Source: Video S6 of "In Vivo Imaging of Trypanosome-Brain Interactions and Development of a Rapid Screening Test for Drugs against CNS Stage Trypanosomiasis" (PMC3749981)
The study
The authors infect CD-1 mice with Trypanosoma brucei brucei GVR35, treat them with trypanocidal drugs, and look for parasites by whole-animal bioluminescence and by multi-photon microscopy through the thinned parietal skull of anaesthetised mice.

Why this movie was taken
It belongs to a test of how diminazene affects parasites in the meninges. The mouse received one 40 mg/kg dose 21 days after infection and was imaged at day 44. The parasite line is not named in the caption, but is probably luciferase-expressing GVR35. Blue is most likely injected DB75, a fluorescent compound that can label host-cell nuclei and trypanosomes; red is probably a dextran marker of blood plasma. The caption does not name the colours, and the cyan signal is unexplained. Single view, approximately real time; the printed clock runs from 0 to 5.899 s over 49 frames (about 0.12 s apart). Stated frame width 424 µm, which seems large for the size of the nuclei.

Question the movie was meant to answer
Are moving trypanosomes present in the meninges of this treated mouse, or not?

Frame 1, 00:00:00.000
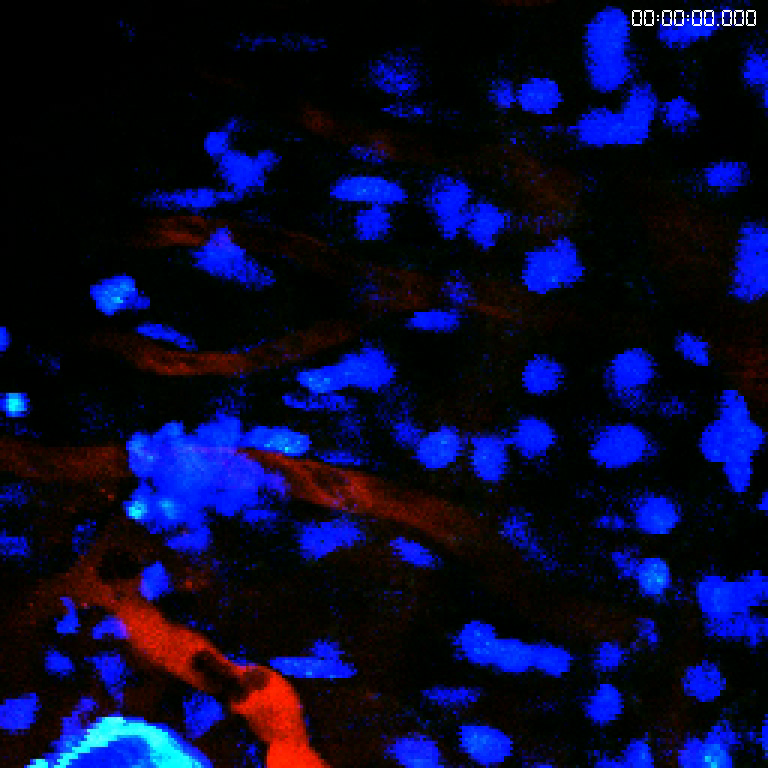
This is the living meninges, probably the dura: in other work DB75 given by vein rapidly labels nuclei there because dural vessels leak (PMC5595162). *T. brucei* lives outside host cells and swims by beating its flagellum. In other work, one late dose of diminazene clears blood parasites for a time while those in the brain keep multiplying, and it provokes severe neuroinflammation (PMC4624684). This movie asks whether swimming parasites remain in the meninges 23 days after one dose.

DB75, which binds DNA, probably labels the many rounded to elongated bodies, whose shapes fit host nuclei. Flattened ones beside vessels may be endothelial or perivascular cells. A dense cluster overlies one vessel; it is probably a group of leukocytes, perhaps inflammation outlasting treatment, though a still frame cannot identify them. The plasma marker mostly outlines vessels, and dark gaps in the brightest one are probably blood cells excluding it. The intense curved structure at the tissue edge is probably thinned skull bone, which gives its own signal under this kind of laser without dye (PMC5595162).

In this study's movie of infected meninges at 25 days, DB75 shows trypanosomes mainly as small bright dots, their nucleus and kinetoplast, that jump between frames. I see no such dots here. Motility needs the next frames: parasite dots should shift within fractions of a second, while resident nuclei stay put.

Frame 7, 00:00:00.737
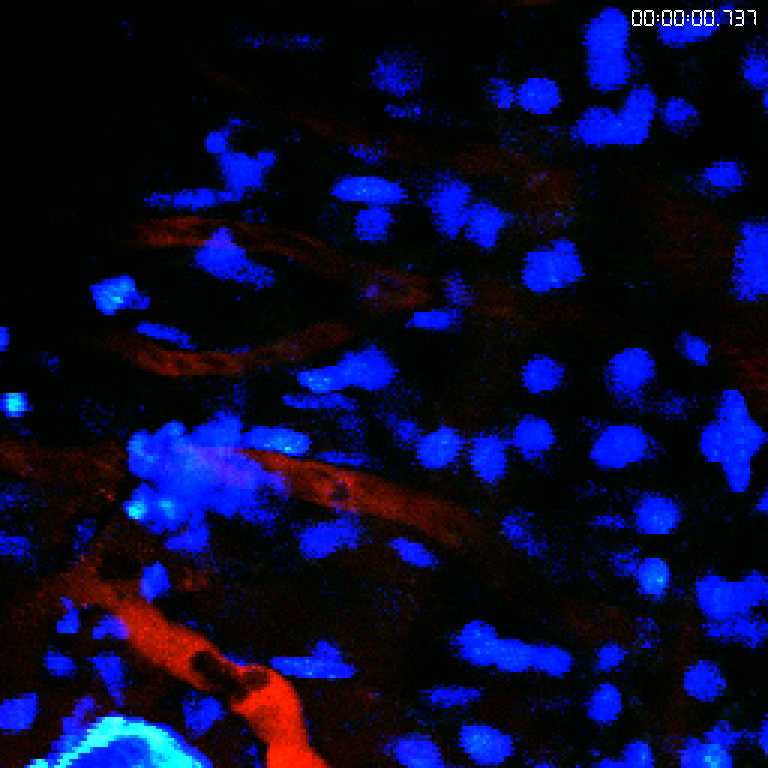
Blood is still moving through several of these meningeal vessels. In the thinner loops and the vessel leaving the nuclear cluster, dark streaks in the plasma marker rearrange between consecutive frames, as expected when red cells displace labelled plasma. They change too much in 0.12 s for me to follow one cell or read a flow direction.

The brightest vessel differs: its dark gaps keep their shape and place throughout. If they are blood cells, as I suggested, these are held or stalled rather than flowing. They show no clear DB75 signal, so they could be packed red cells, but a fixed wall structure is also possible.

The DB75-labelled bodies, including the cluster, stay put, which supports resident or slow-moving host nuclei; leukocytes crawl too slowly to shift visibly in 0.74 s. No slender body wriggles among them. A changing dark gap with a trace of DB75 signal, just beyond the cluster, is worth watching, but passing blood cells could explain it.

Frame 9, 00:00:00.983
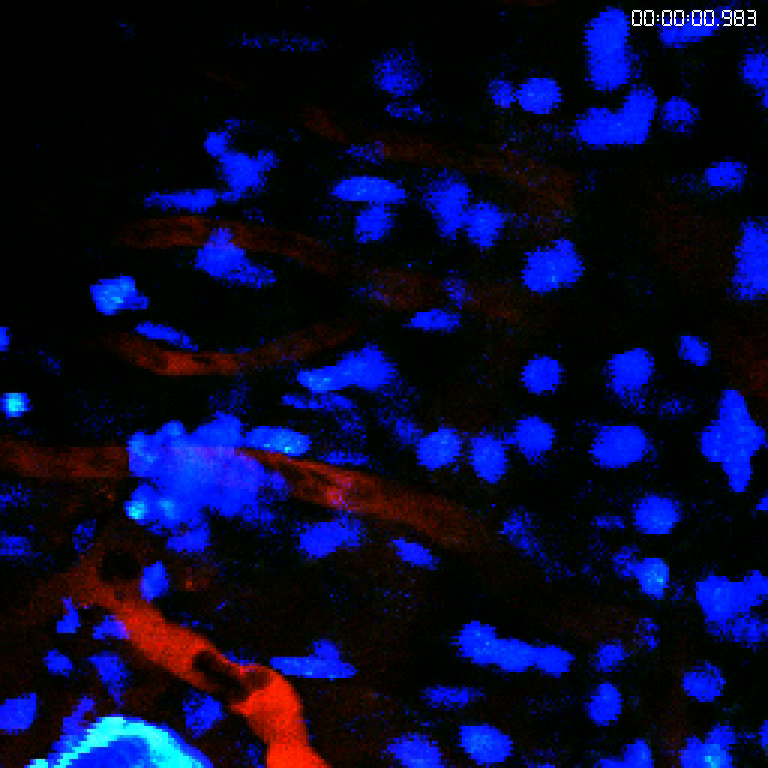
Blood keeps flowing past a largely motionless population of meningeal cells. In the vessel leaving the nuclear cluster, the dark gap seen at 0.737 s is gone by 0.860 s. At 0.983 s a small patch of mixed DB75 and plasma signal occupies almost the same spot, with new dark streaks closer to the cluster. Passing red cells would explain the changing gaps, while DB75 signal that stays in place probably comes from a nucleus in or against the wall.

The tissue probably moved briefly through focus at 0.860 s. The stretch of this vessel farther from the cluster loses about half its plasma signal, while a fainter, probably deeper segment along the same line brightens by more than half, and a weak DB75 body at its end fills in. All three reverse by 0.983 s. Opposite changes in two parts of one vessel, with a nucleus following the deeper part, fit a brief focus dip better than swimming or a plasma bolus.

The gaps in the brightest vessel still hold their place, and the other nuclei stay put. No moving parasite is identifiable so far.

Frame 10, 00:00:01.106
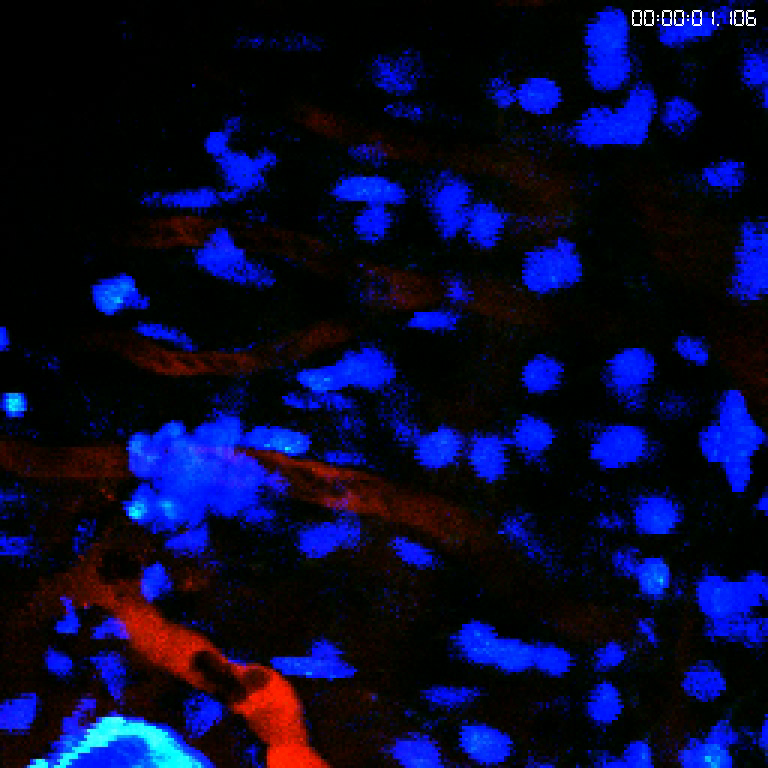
Red cells are still streaming through the smaller meningeal vessels, and the lower loop now shows it best. Where one dark gap sat in fairly bright plasma at 0.983 s, there is now a row of slanting dark streaks, probably a train of red cells crossing while the laser scans line by line. That would distort their shapes, so the slant alone does not give flow direction. The plasma signal in both loops has weakened along much of their length, perhaps because more red cells are displacing plasma, though a small focus shift could contribute.

In the vessel leaving the nuclear cluster, the dark streaks rearrange again and plasma signal around the small DB75 patch falls by about a third, yet the patch's own DB75 signal hardly changes. That favours a nucleus in or on the wall over a passing blood cell: moving blood changes the plasma over it and leaves the label in place.

The gaps in the brightest vessel and the surrounding nuclei hold still, so there is still no identifiable moving parasite.

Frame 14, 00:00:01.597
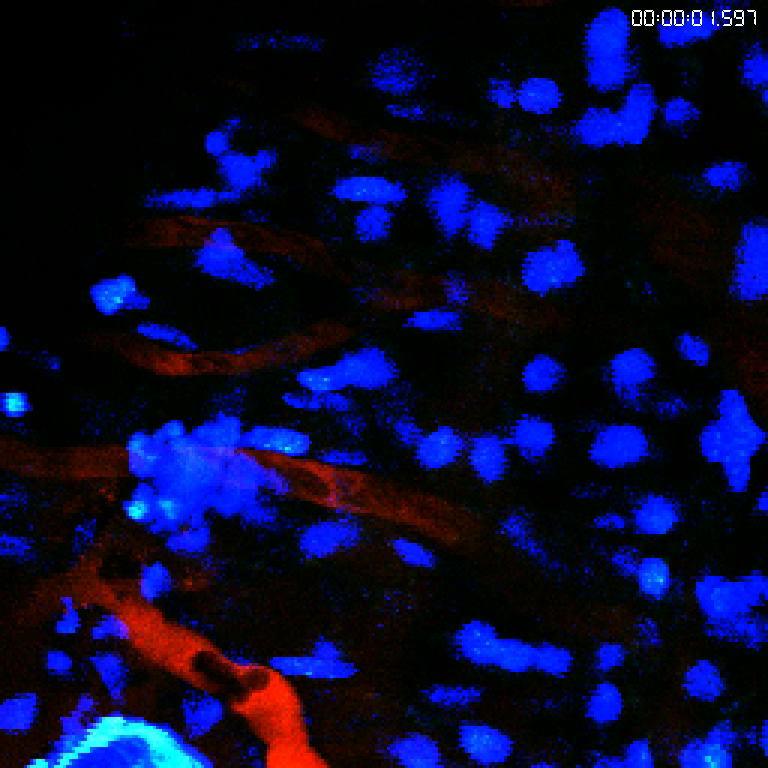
Blood is still flowing through the vessel beside the nuclear cluster, and plasma signal shows through the cluster's margin, clearest at 1.229 and 1.351 s before fading. The vessel therefore probably runs on over or under these cells without being blocked by them. Just beyond, narrow dark streaks are replaced by 1.597 s by a broad oval gap rimmed with plasma. This is probably one large blood cell or several red cells together, though its speed and direction cannot be read.

The DB75 patch weakens over these frames and partly recovers by 1.597 s, always at the same site. The thin, branching line now seen there is drawn mainly by the plasma marker along the gap's edge. The DB75 signal itself stays diffuse and merges with a well-labelled nucleus just outside the wall. It is probably the blurred edge of that nucleus, or of another on the wall; I see no small bright dots that would suggest a parasite.

In the lower loop, the slanting streaks give way to brighter plasma, consistent with red cells moving on. The brightest vessel's gaps and the tissue nuclei stay fixed, so I still identify no swimming parasite.

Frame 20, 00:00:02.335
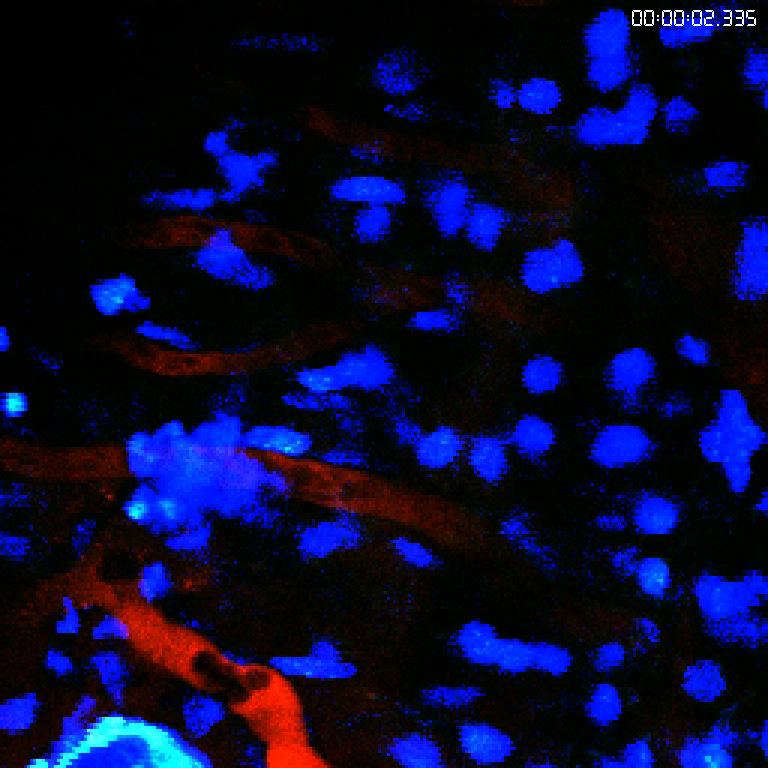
Red cells are still crossing the small meningeal vessels faster than the scan can follow. In the lower loop, a narrow dark gap spans the lumen at 2.212 s but is absent 0.12 s before and after, as expected for a red cell, or a few abreast, carried through by flow. In other work, capillary red cells move at hundreds of micrometres per second or more, whereas a *T. brucei* cell swimming through blood averaged 24 µm per second (PMC4752354), so such a brief gap fits transport by blood better than swimming.

Beside the nuclear cluster, the broad oval gap breaks up and more even plasma replaces it by 2.335 s, so those cells were passing, not stuck. The weak DB75 patch barely changes at 2.089 and 2.212 s, then fades at 2.335 s as the plasma signal over it drops. Label that varies in strength but stays at one site beneath passing blood again fits a nucleus on or beside the wall.

The brightest vessel's gaps and the tissue nuclei remain fixed, and no swimming trypanosome is identifiable.

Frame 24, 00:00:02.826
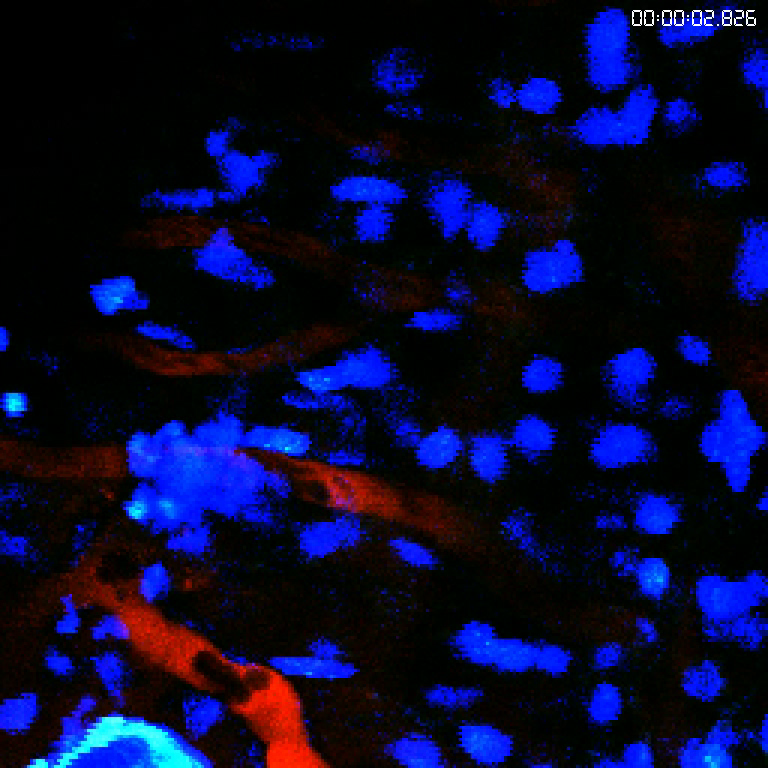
Red cells continue to pass through the vessel beside the nuclear cluster in uneven groups. An oval gap at 2.458 s becomes two smaller gaps at 2.581 s, and more even plasma replaces them by 2.703 s. At 2.826 s, the marker brightens sharply beside a new dark gap, probably a plasma-rich stretch between red cells; no flow direction can be read.

The weak DB75 patch brightens with that plasma, to more than twice its level at 2.703 s, and partly rings a small dark centre. Its fixed position amid passing cells still favours a wall nucleus. Fewer red cells above it, letting more of its light out, could explain the joint rise. A leukocyte stuck in the lumen should exclude plasma steadily, yet this gap clears at 2.703 s. A curled, anchored parasite could make a ring, but I see none of the compact bright dots that DB75 gives trypanosome nuclei and kinetoplasts.

The loops' gaps also rearrange, while the brightest vessel's gaps and the tissue nuclei hold still. I still identify no moving trypanosome.

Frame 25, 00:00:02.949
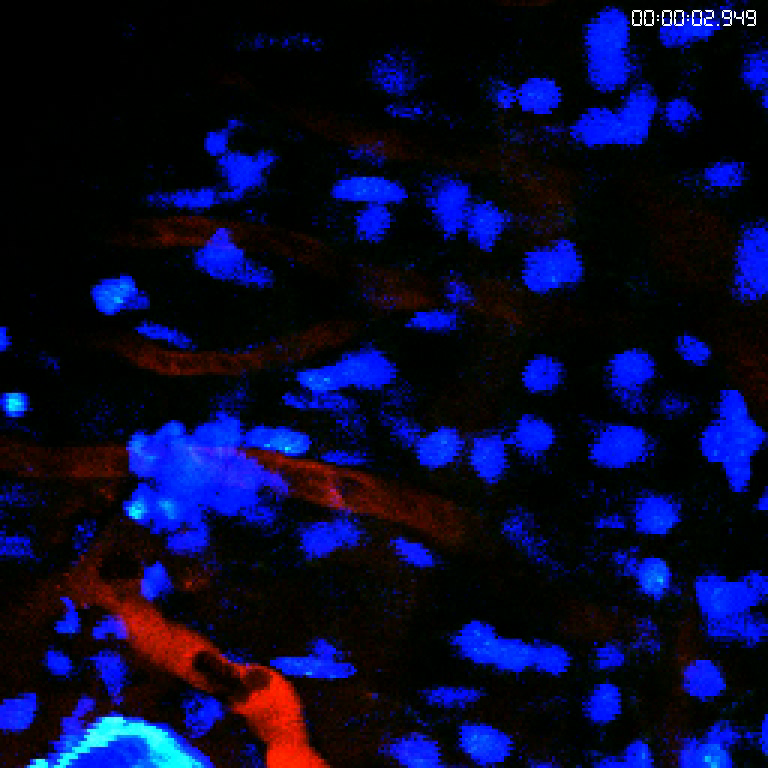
Blood cells have moved on again in the vessel beside the nuclear cluster. The plasma-rich stretch and the round gap on its cluster side are gone, leaving dimmer, more even plasma, and a new dark gap sits just beyond the weak DB75 patch, probably another red cell or small group.

The patch's DB75 signal falls back together with the plasma around it, without leaving its spot. The partial ring of 2.826 s is replaced by a thin oblique streak, but most of that line lies in the plasma marker, as plasma squeezed between red cells could draw it; the DB75 part is hardly above the grain of other weak nuclei. A nucleus on or beside the wall, seen through changing blood, explains the fixed site and the shared rise and fall. A tethered trypanosome is not excluded, but it should show compact bright dots, and none appears.

The brightest vessel's gaps and the tissue nuclei are unchanged.

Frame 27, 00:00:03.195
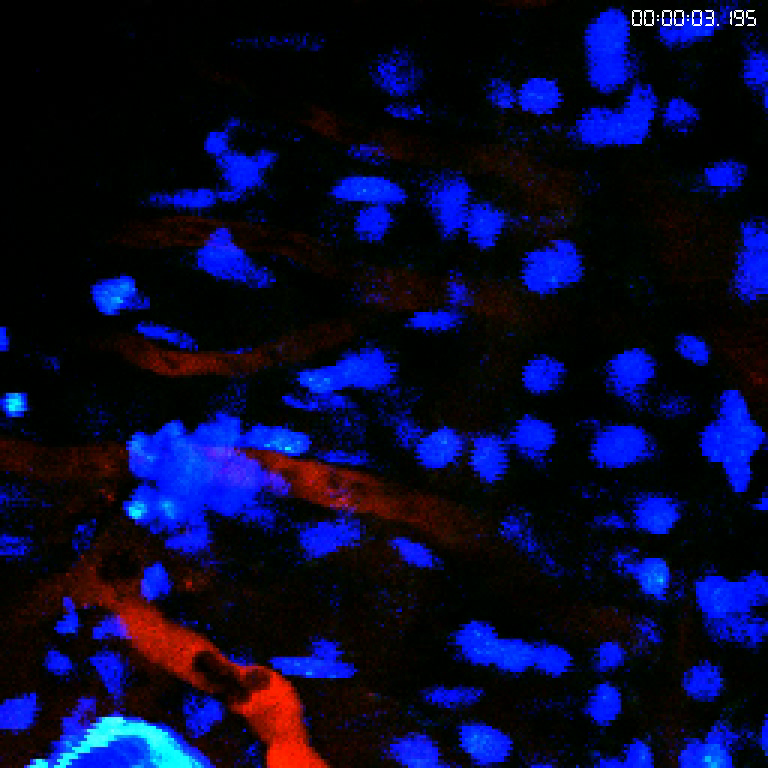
Red cells keep passing through the vessel beside the nuclear cluster. The gap beyond the weak DB75 patch is gone by 3.072 s, and at 3.195 s richer plasma fills the stretch nearest the cluster, broken by small new gaps. The upper loop's plasma dims while the lower loop's brightens at its bend, so cells and plasma are probably still spaced unevenly in each.

The DB75 patch stays at its site, faint and diffuse at 3.072 s and stronger at 3.195 s as plasma over it brightens. Its changing speckles look like the photon noise of other weak nuclei. In other work a *T. brucei* flagellum beat about 18 times per second (PMC4752354), too fast for 0.12 s frames to follow, so a missing wave proves nothing. More telling is the missing pair of compact dots that DB75 gives a trypanosome. A nucleus on or beside the wall remains likelier.

The brightest vessel's gaps and the tissue nuclei stay fixed, and no body swims through the tissue.

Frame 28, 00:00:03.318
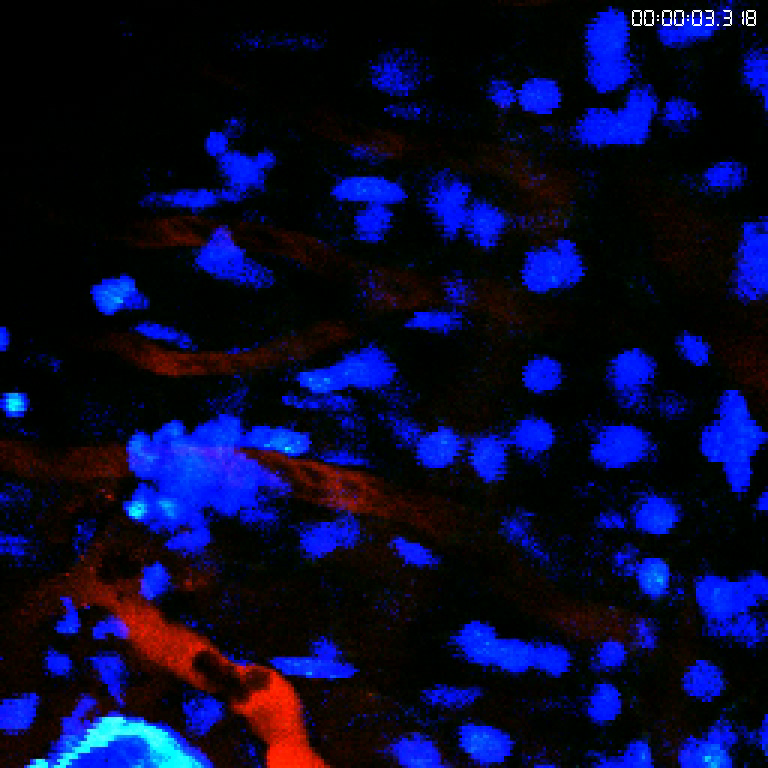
The tissue probably dips through focus again here, while blood keeps flowing. The stretch of vessel farther from the nuclear cluster loses nearly half its plasma signal, a faint segment along the same line about doubles, and the weak DB75 body at its end brightens, the same combination as at 0.860 s, 2.46 s earlier. The vessel therefore probably descends below focus and carries on rather than ending where its signal fades. A small movement, perhaps breathing, would bring the deeper part into view.

Red cells now crowd the part beside the cluster. The plasma-rich stretch of 3.195 s has given way to dimmer plasma, split by elongated dark streaks running along the lumen, which fits several red cells sliding through together.

The weak DB75 patch stays at its site as a diffuse haze with no outline and no compact dots, as a blurred nucleus on or beside the wall would look.

The brightest vessel's gaps and the well-labelled nuclei hold still, and no trypanosome is seen swimming.

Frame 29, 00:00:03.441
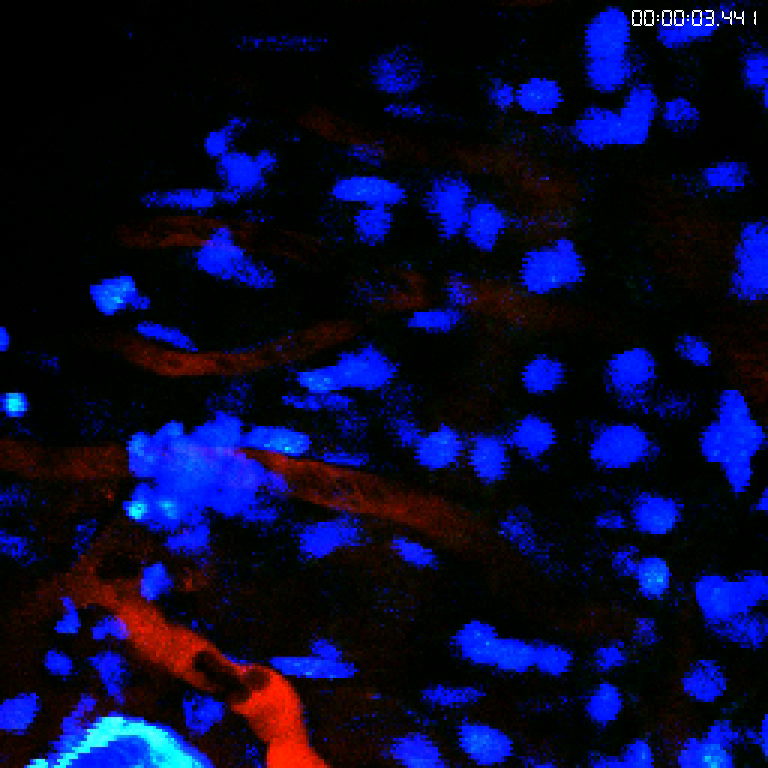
The brief focus dip passes while blood keeps flowing. Beyond the nuclear cluster, the vessel regains its plasma signal, the faint far segment fades to its usual level, and the weak DB75 body at its end dims with it, much as after 0.860 s. The upper loop, scanned earlier in this frame, still shows the displacement: its far stretch nearly vanishes while a faint trunk beyond the end of the loops brightens. The deeper part of each vessel thus shows up as the shallower part fades, which supports tissue movement, perhaps from breathing, over uneven plasma.

Red cells still rearrange: the long streaks beside the cluster give way to more even but dimmer plasma with small dark flecks, and small gaps appear in the lower loop. The weak DB75 patch is faint, and the plasma over it has dropped too, so overlying red cells or the focus shift could both dim a nucleus there.

The brightest vessel's gaps and well-labelled nuclei stay fixed, and no swimming trypanosome is identifiable.

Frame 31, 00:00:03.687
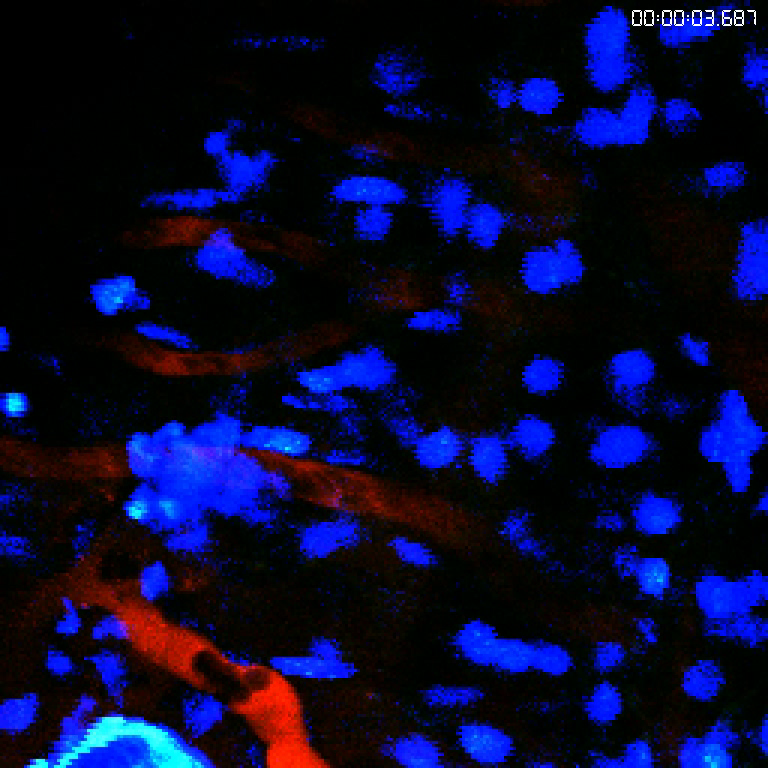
Blood keeps flowing, and the upper loop now shows more of its route: at 3.564 s its plasma signal runs almost continuously to the faint segment near the end of the lower loop, then breaks up again. The two loops probably converge there as branches of one small vessel lying partly out of focus. By 3.687 s a dark streak splits the upper loop's plasma lengthwise, as passing red cells could do.

Beside the nuclear cluster, red-cell gaps reappear and rearrange. The weak DB75 patch is at its faintest at 3.564 s and back to its usual level at 3.687 s. Its angular look then comes from a few speckles beside a plasma line, no stronger than the grain of other weak nuclei, so the shape is not evidence for a flexing parasite. A nucleus on or beside the wall, seen through changing blood, still suffices.

The brightest vessel's gaps and the tissue nuclei stay fixed, and nothing visibly swims.

